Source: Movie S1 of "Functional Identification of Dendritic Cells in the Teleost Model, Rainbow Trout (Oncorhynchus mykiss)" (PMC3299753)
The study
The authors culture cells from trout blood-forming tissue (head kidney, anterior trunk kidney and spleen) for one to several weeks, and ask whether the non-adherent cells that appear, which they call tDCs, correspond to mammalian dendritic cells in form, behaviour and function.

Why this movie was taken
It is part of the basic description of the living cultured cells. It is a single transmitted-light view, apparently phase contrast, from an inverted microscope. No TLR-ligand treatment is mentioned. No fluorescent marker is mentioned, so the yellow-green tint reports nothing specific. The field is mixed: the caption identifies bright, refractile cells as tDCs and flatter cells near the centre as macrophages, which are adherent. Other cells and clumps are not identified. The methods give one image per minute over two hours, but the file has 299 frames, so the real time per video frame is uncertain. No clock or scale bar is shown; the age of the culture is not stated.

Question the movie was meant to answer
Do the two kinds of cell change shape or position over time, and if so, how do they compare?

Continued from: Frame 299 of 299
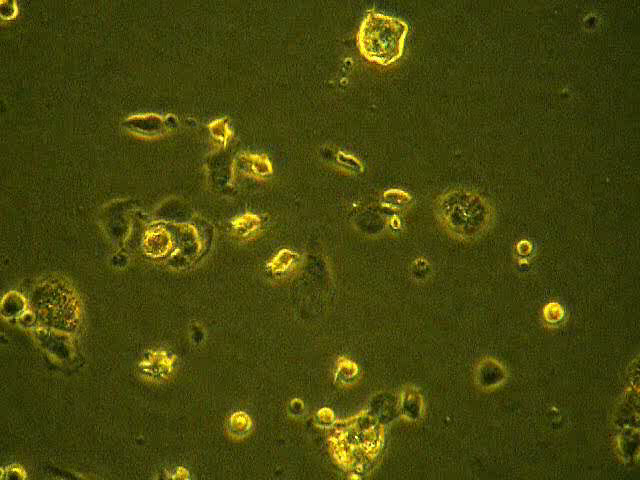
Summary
Two kinds of myeloid cell show different uses of the cytoskeleton. Real time is uncertain, so times are frame numbers. The tDCs cycle between protrusion, probably actin-driven, and shortening, probably by actomyosin, as their spikes, veils and long processes show. By frame 81 one was spreading out of a granular cell. It bridged to the rounder macrophage's side by 98, released its rear by 112 and gathered itself by 126, leaving the granular cell intact. After 161 this tDC left the rounder macrophage and spread a veil (179) toward the tapered one; it overlapped that cell by 231 and was clear by 299.

The macrophages stayed thin and changed slowly. The rounder one held its place. The tapered one did not stay anchored: the sheet at its broad end had almost vanished by 140, its granular body was creeping toward the narrow tip by 199, a new margin formed there by about 208, and by 299 the cell had crept about a third of its length with its taper reversed. Most tDC contacts looked brief; lasting uptake was never shown.

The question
The movie answers clearly for shape and partly for position. Between frames 1, 81, 140, 231 and 299, tDCs repeatedly exchange spikes, veils, arches and compact forms, while the macrophages remain flat and remodel slowly. Many tDCs also travel several body lengths; one macrophage stays put and the other creeps. Front-first extension with delayed rear release (98 to 126) supports crawling. However, smooth bodies drift in the same direction at roughly half the pace, so passive transport probably contributes. Drift is not uniform either: one smooth round cell stops after about 179 while others continue. Travel also varies: the crescent-shaped tDC beside the rounder macrophage, and a star-shaped refractile cell below the left-hand clumps, change shape yet hardly move. Only two macrophages are compared, and antigen uptake and T-cell activation are not tested.

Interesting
1. Many tDCs share a heading and usually outpace drifting bodies. They may combine crawling with flow, or follow a chemical or flow cue. The shared heading is clear; its cause is not. Inert beads, sealed chambers, reversed flow and actin inhibitors would separate these.

2. Rounding is a reversible tDC state in at least one cell. The tDC that left the dark round cell can be followed to the place above the lower clump: it is ragged at 81, compact with small projections at 140, round at 231, sends out a process by 249 and is pointed at 299. A smooth outline therefore does not exclude a tDC. A live membrane dye and an actin reporter could show what changes.

3. The tapered macrophage reverses its polarity. It loses the old broad sheet (by 140) before the tDC reaches its side, but the new margin appears (about 208) once that tDC lies almost against it, and the cell then creeps away from the overlapped end. Contact cannot explain the first step; whether it influenced the new front is open. Adhesion imaging, with and without tDCs, would test this.

